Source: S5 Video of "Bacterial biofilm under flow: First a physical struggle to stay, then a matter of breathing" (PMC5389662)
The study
The authors grow Escherichia coli biofilms in millifluidic channels 1 mm wide and 30 mm long, with five different heights (250 µm to 1 mm), all fed with medium at 1 ml/h. Changing the height changes the shear stress on the channel bottom. They ask how flow affects biofilm development.

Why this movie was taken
It is one of five matching movies, one per channel height; this is the 250 µm channel, the lowest one, with the highest shear stress. The strain is TG1 carrying the F' plasmid (F conjugation pilus), in M63B1 minimal medium with glucose at 37 °C. Exponentially growing cells were injected and left to settle for 1 h 30 before flow and imaging began. Bright field, 20x objective, no fluorescent marker; biomass reduces transmitted light, so it looks darker. Single panel; the right edge of the picture is the right edge of the channel, and left is towards the channel centre. One frame every 5 min for about 20 h. Field about 330 x 440 µm; no scale bar or clock in the frames seen.

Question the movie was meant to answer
Where and when does biomass appear on the channel bottom under this flow, and how does its distribution change over time?

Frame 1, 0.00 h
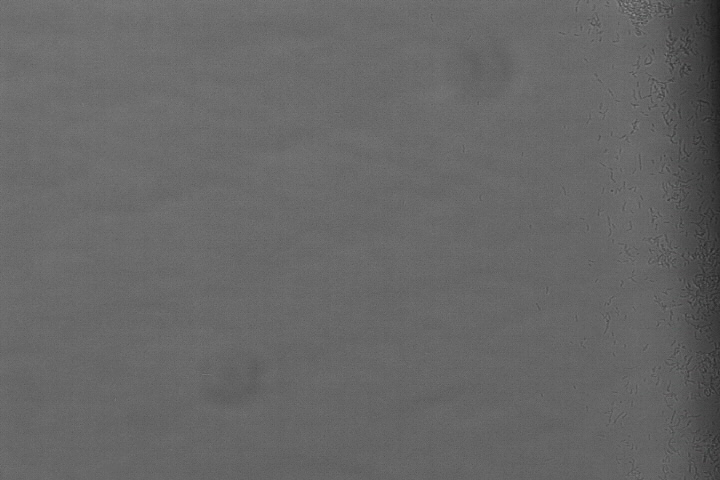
The living material here is a founder population of E. coli TG1 rods on the floor of a shallow channel, where each cell has to hold on against flow while it grows and divides. The F' plasmid encodes conjugative F pili, which in other E. coli work act as adhesins, binding surfaces and neighbouring cells and so promoting biofilm formation. Medium brings glucose and removes waste, but it also drags on cells and carries off loosely held ones. Shear on the floor is highest over the middle of the channel and falls toward the corner with the side wall, so the experiment can ask whether biomass builds up where cells are sheltered or where they are best fed.

At this point colonization is sparse and strongly uneven. Single rods and small clusters, largely one layer deep, crowd near the side wall, thin out over several tens of micrometres, and give way to an almost bare floor with only a few isolated rods. The darkest strip at the wall is probably mostly the wall's own shadow, not biomass. The onset of flow may already have stripped weakly attached cells from the middle, or cells may have settled unevenly; one frame cannot separate these. No mature biofilm is visible.

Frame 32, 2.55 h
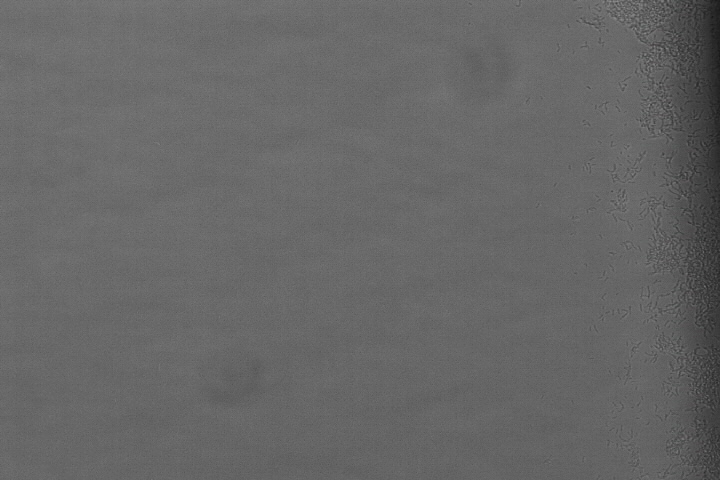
The founders near the side wall are multiplying in place, and clusters there are turning into microcolonies. Loose groups of rods present at the start have steadily filled in and widened into tightly packed patches, some now touching. Because the patches grow gradually where founders already sat, division with daughters kept beside their mothers is the likely main source, though capture of drifting cells could add to it. F pili probably help hold these cells together, but the movie cannot show them.

Farther from the wall, the outer fringe stays thin. Most of its scattered rods change position or are replaced between frames, and the floor toward the channel centre is still almost bare. There is an exception: one isolated founder about 100 µm from the wall keeps its site from the start and has become a pair. With 2.5 h of glucose medium at 37 °C, enough for a few divisions, the lack of net gain elsewhere in the fringe suggests that many cells or their daughters there are swept off or move away. That fits shear limiting retention, but the sparse initial seeding also contributes, so poor colonization of the centre is not yet proof of shear.

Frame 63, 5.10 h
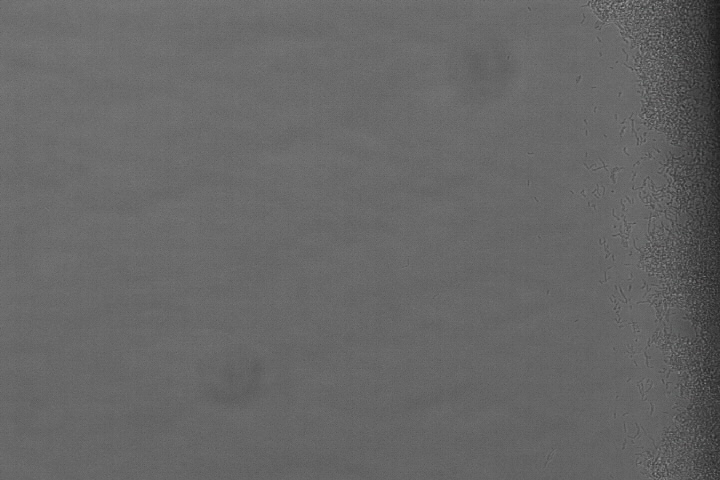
The microcolonies along the side wall have fused into an almost continuous band, because growth is filling the gaps between them more than extending the colony outward. Bare pockets between patches close step by step from about 3 to 5 h, while the band's inner edge moves toward the channel centre by only a few cell lengths in most places. Packed rods now give a denser, darker texture, so some cells are probably starting to stack, though one focal plane cannot prove it.

The fringe has not thickened, even though these hours should allow about two or more divisions in glucose medium. Most of its rods keep changing places, so losses there roughly balance division and new arrivals. Cells packed in the band are probably retained by contacts with neighbours and by weaker flow near the wall. Lone rods usually resist drag less well, but not always: the founder that has held its site since 0 h is now a small tuft of a few rods. Fresh medium also reaches the nearly bare centre, so starvation is an unlikely reason for its emptiness; poor retention and sparse seeding both remain possible.

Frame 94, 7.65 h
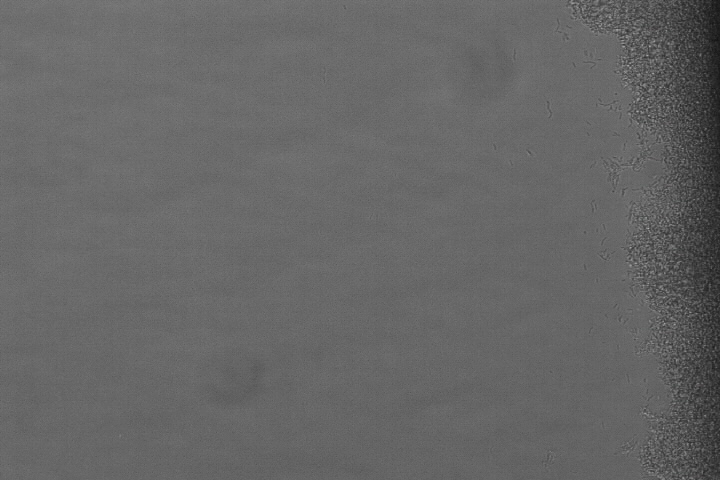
The wall-side biofilm is now advancing as a dense front: the remaining gaps within the band have mostly closed, and its edge has moved roughly 10 µm toward the channel centre, gradually and unevenly. This is probably division within the band, with daughters held by packed neighbours. Its coarser, darker texture also suggests more stacking, though depth remains unproven.

Between this front and the bare floor, scattered rods have become fewer, partly because the band has absorbed the nearest ones. Further out, three anchored sites show that retention can succeed or fail. The founder that has kept its place since 0 h has grown from a tuft into a tight, partly stacked cluster about 10 to 15 µm long, so its lineage keeps many of its daughters: a true, though slow-growing, microcolony. Two other sites stay occupied for about two hours or more without building up; one goes from a single rod to a pair, then a small cluster, and back to about one or two rods, as if daughters detach from an anchored cell. Colonization of exposed floor therefore seems limited by rare founding and by losing progeny, not by an absolute inability to hold on. This fits shear but does not prove it. The centre remains almost bare.

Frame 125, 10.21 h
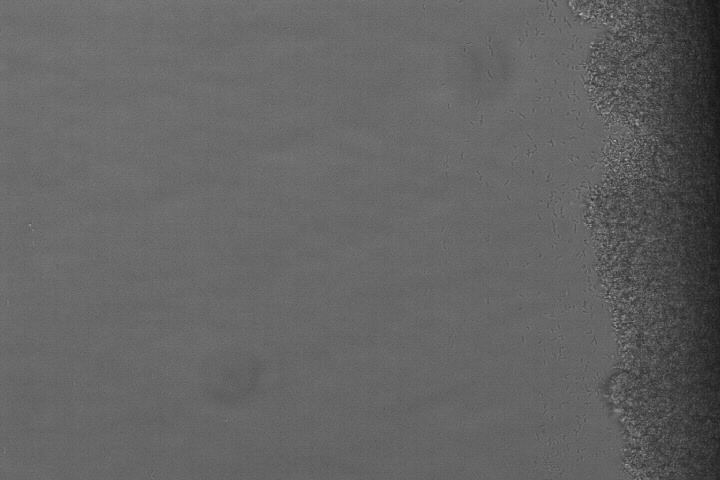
The biofilm grows steadily and is then rearranged as a whole in one abrupt event. Until about 9.4 h the packed front advanced gradually, filling most of its last indentation, as expected from division within the band. The edge ends up roughly 15 to 25 µm further out in most places, faster than before.

Between 9.47 and 9.55 h, within a single 5 min interval, the arrangement of cells changes all along the band and through most of its visible width, having changed only gradually before and changing only gradually again afterwards. The outermost projection is cut back by some 20 µm. Toward the other end a bulge seems to shift a similar distance along the wall and becomes a rounded, out-of-focus lobe, the best evidence yet of growth in depth. Division is far too slow for this; a surge of flow that sheared, tore and redeposited cohesive biomass is the likeliest cause, though the surge is not seen. A jump of the view is unlikely: a few rods remain at the same site where a floor cluster stood, and no shift realigns the cells.

The exposed floor is swept too. That cluster, grown from a founder in place since 0 h, is stripped to those few rods, and a smaller one vanishes. Single rods then accumulate over the next 45 min, up to about 80 µm beyond the front. Too few cells were there to produce them by division, so most are probably recruits shed here or upstream. The centre remains nearly bare.

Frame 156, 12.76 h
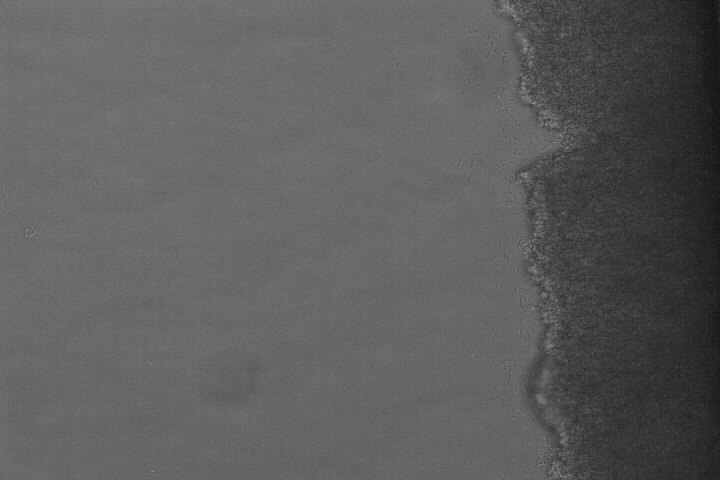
The biofilm is now expanding in bulk, in depth as well as across the floor. Its edge has advanced some 40 to 50 µm in most places, faster than before and gradually speeding up, to roughly 20 µm per hour. Neighbouring stretches, including the lobe, moved out together and largely kept their outlines, so growth throughout the band is probably pushing the edge, rather than division at the rim alone; slow flow-driven creep could add to it. The band also blocks more light almost up to its margin, and its edge is increasingly blurred, strong evidence of a thick, steep-sided mass. Thickness probably limits glucose or oxygen in the depths, though this is unseen.

The shallow indentation has become a sharp cleft because its thinner, still-focused cells lag behind the thick biomass on either side.

Most recruits stay scattered and are overrun by the front, but not all fail to gather. At the site where the older floor cluster had been stripped, a loose patch of a few tens of rods forms by about 10.7 h. It keeps its place, tightening and loosening but hardly widening, until the front reaches it near the end. Survivors, recruits or both could have built it. Small colonies on exposed floor are therefore possible but rare and slow beside the wall-grown mass. The centre is still nearly bare.

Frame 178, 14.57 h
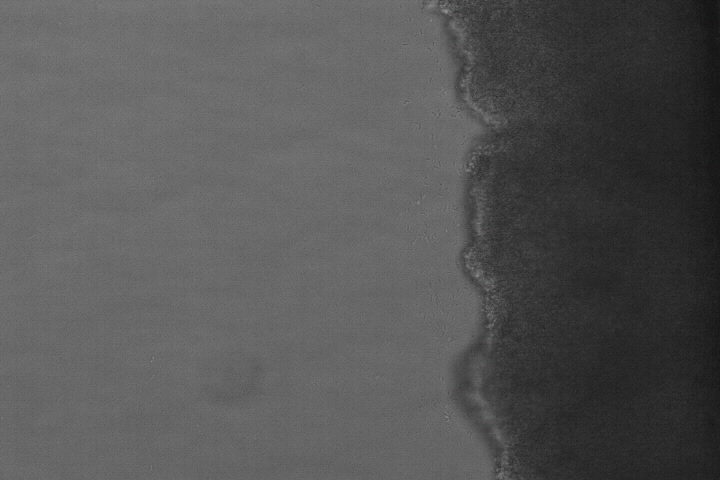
The biofilm keeps expanding as one cohesive body, thickening as it spreads. Its edge moves another 35 to 45 µm toward the channel centre, still gaining speed slowly to about 25 µm per hour, with the lobe and other contours recognizable and no abrupt tearing. This favours growth throughout the mass over a flow-driven slide, although slow creep remains possible. The band widened by only about a third while passing even less light. Growth is thus probably divided between spread, added depth and shedding, and starvation inside may slow it.

The cleft is being squeezed shut: its mouth narrows, mainly because the biomass on one side shifts along the wall toward it, and its thin, focused cells give way to blurred, thicker material.

Rods still occupy a narrow zone ahead of the front, now over newly approached floor, so shedding or recruitment probably renews them. No new cluster builds up among them. Far out, a small isolated cluster dwindles to about a single rod between roughly 12.9 and 13.5 h, again consistent with poor retention on exposed floor.

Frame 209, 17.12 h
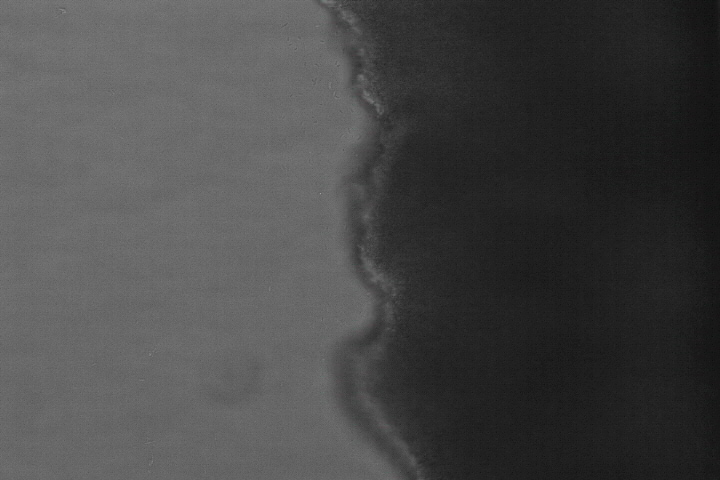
The biofilm is carrying its own foothold into floor that single cells have failed to colonize. Its edge advances about 65 to 75 µm along most of the front, less at one end, at a near-steady 25 to 30 µm per hour. That is slightly faster than before, with no visible tearing. The band is about half again as wide and its remaining granular texture has darkened away, so the mass probably thickened too. Growth throughout, with attached neighbours sharing the drag, explains this best; slow creep could contribute.

From about 15.4 h, a blurred margin widens ahead of the focused cells along the middle of the front, as already seen at the lobe. Upper biomass probably bulges over the floor, nearer fresh medium, though defocus exaggerates this. The old cleft is now a shallow kink, while the lobe stands out more.

The fringe rods there are largely overrun without equal replacement, weakening my idea of continual renewal. At fixed pump flow, the narrowing channel should speed flow past the front, yet expansion continues.

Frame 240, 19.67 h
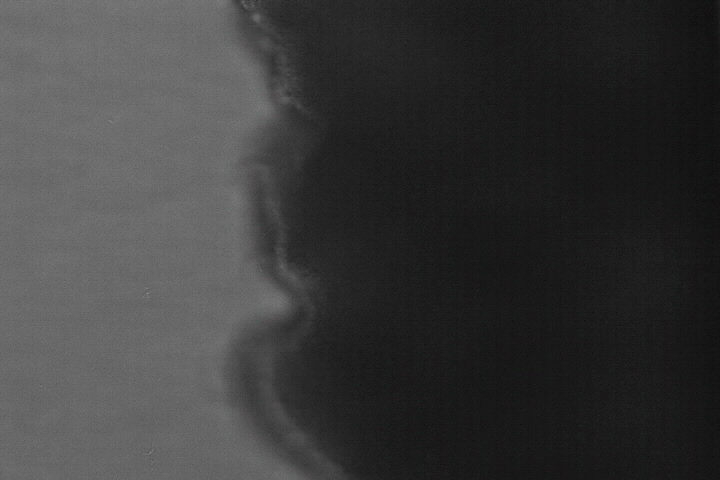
The biofilm is still invading the channel as one cohesive mass, but its spread no longer scales with its size. The edge advances another 50 to 65 µm in most places, but slows from about 27 µm per hour near 17 h to about 20 toward the end, even though the band is wider than ever. Each hour it now adds about 7 to 8 % to its width, against about 12 % at the start of this interval. This weakens my idea of growth throughout the mass: division probably concentrates in a fed outer layer, with starved cells behind it, though rising shear, shedding or growth in depth could also limit spread.

Growth at the margin is uneven. The lobe outpaces the adjoining recess, deepening it, and a second out-of-focus bulge swells along the middle of the front from about 17.9 h, overhanging the focused cells. Protruding biomass probably gets more fresh medium, while recesses get less.

The nearby fringe rods have been overrun and scarcely replaced, and no microcolony stands ahead. Here biomass therefore reached the inner floor by expansion from the side wall, consistent with shear limiting independent colonization without proving it.

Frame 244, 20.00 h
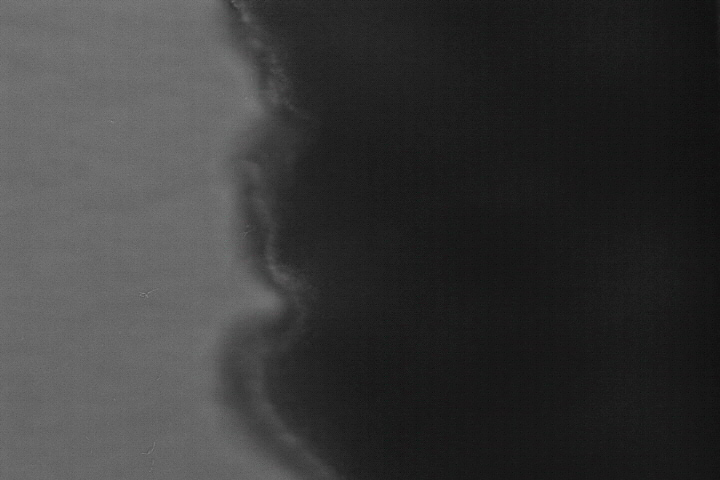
The biofilm is still invading the channel at the end of the movie, with no sign yet of a steady state between growth and shedding. Its edge advances about 6 to 8 µm in 20 min, roughly 20 µm per hour, matching the late pace. The whole front moves together without tearing, consistent with continued division in a fed outer layer. The recess keeps up with the lobe this time, so unequal feeding need not deepen it continuously.

A few sharply focused rods lie on the floor within the blurred margin along the middle of the front. This supports overhang: raised biomass probably reaches past its own foothold and covers floor cells before the packed base arrives.

Further out, a small cluster holds one site while its rods reorient and its outline lengthens. At least one cell is probably anchored as others swing, divide or attach. Attachment there is therefore possible, but this cluster remains far from a microcolony, while the wall-grown mass holds most of the biomass.

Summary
E. coli biomass in this high-shear channel builds up from the side wall and spreads inward as a cohesive mass. At 0 h, founder rods crowd near the wall and are rare farther in. By 2.55 h they form microcolonies, probably mainly by dividing in place, and by 5.10 h these have fused into a band about 50 µm wide. Between 9.47 and 9.55 h, one abrupt event rearranges cells throughout the visible band, cuts back one projection, raises a blurred lobe and strips clusters from the floor, too fast for division; an unseen surge of flow is likely. Single rods then accumulate beyond the front. One isolated founder site does build a small cluster over 9 h and, after being stripped, a second loose one, but the front overruns it. By 12.76 h the band is about 120 µm wide and much more opaque, so it is thick. It advances at roughly 20 to 30 µm per hour, fastest near 16 to 17 h, with overhanging margins, reaching nearly 290 µm by 20 h without reaching a steady state. Contacts between cells, possibly including F pili, probably retain daughters that isolated rods often lose.

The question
The movie answers where and when clearly for this field, but only partly for the whole floor and for cause. Biomass first builds up beside the side wall (0 to 5.10 h), widens and thickens (12.76 h), and occupies about two thirds of the visible width by 20.00 h. Inner floor fills by front expansion; it gains only scattered rods or small clusters independently. The true centreline, about 500 µm from the wall, lies outside the view, so my "centre" meant floor toward it. The matching movies support a role for channel height: in the 500 µm and 1 mm channels clusters already dot the floor at 0 h and biomass covers nearly the whole view by about 10 to 13 h, while the 350 µm channel also fills mainly by a front from the wall, with more rods and small clusters ahead of it. Low wall-side shear fits this pattern, but founders already differ at 0 h, so seeding, early flow and nutrients are not fully separated.

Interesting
First, the front speeds up until about 16 to 17 h, then slows from about 27 to about 20 µm per hour although the band keeps widening. Growth may become confined to a fed outer layer. I am moderately confident, since shedding, creep or growth in depth could also cap the speed. A growth-rate reporter, oxygen sensor and tracer beads in the biofilm would separate these.

Second, the margin bulges beyond its focused base, clearly at 17.12 and 20.00 h. Raised biomass may reach richer medium and shelter floor cells below. Overhang is likely, its benefit a guess. Confocal stacks of fluorescent cells, with flow tracers, would test both.

Third, isolated rods differ in fate. Some sites stay occupied for hours without net gain, while one founder about 100 µm from the wall slowly makes a compact cluster until the 9.5 h event strips it. Exposed floor may thus be limited by rare founding, loss of daughters and occasional sweeping, rather than by any single barrier; confidence is low to moderate, because 5 min intervals hide exchange and there is one such lineage. Faster lineage imaging at several steady flow rates, with and without F pili, would measure attachment and daughter loss separately.

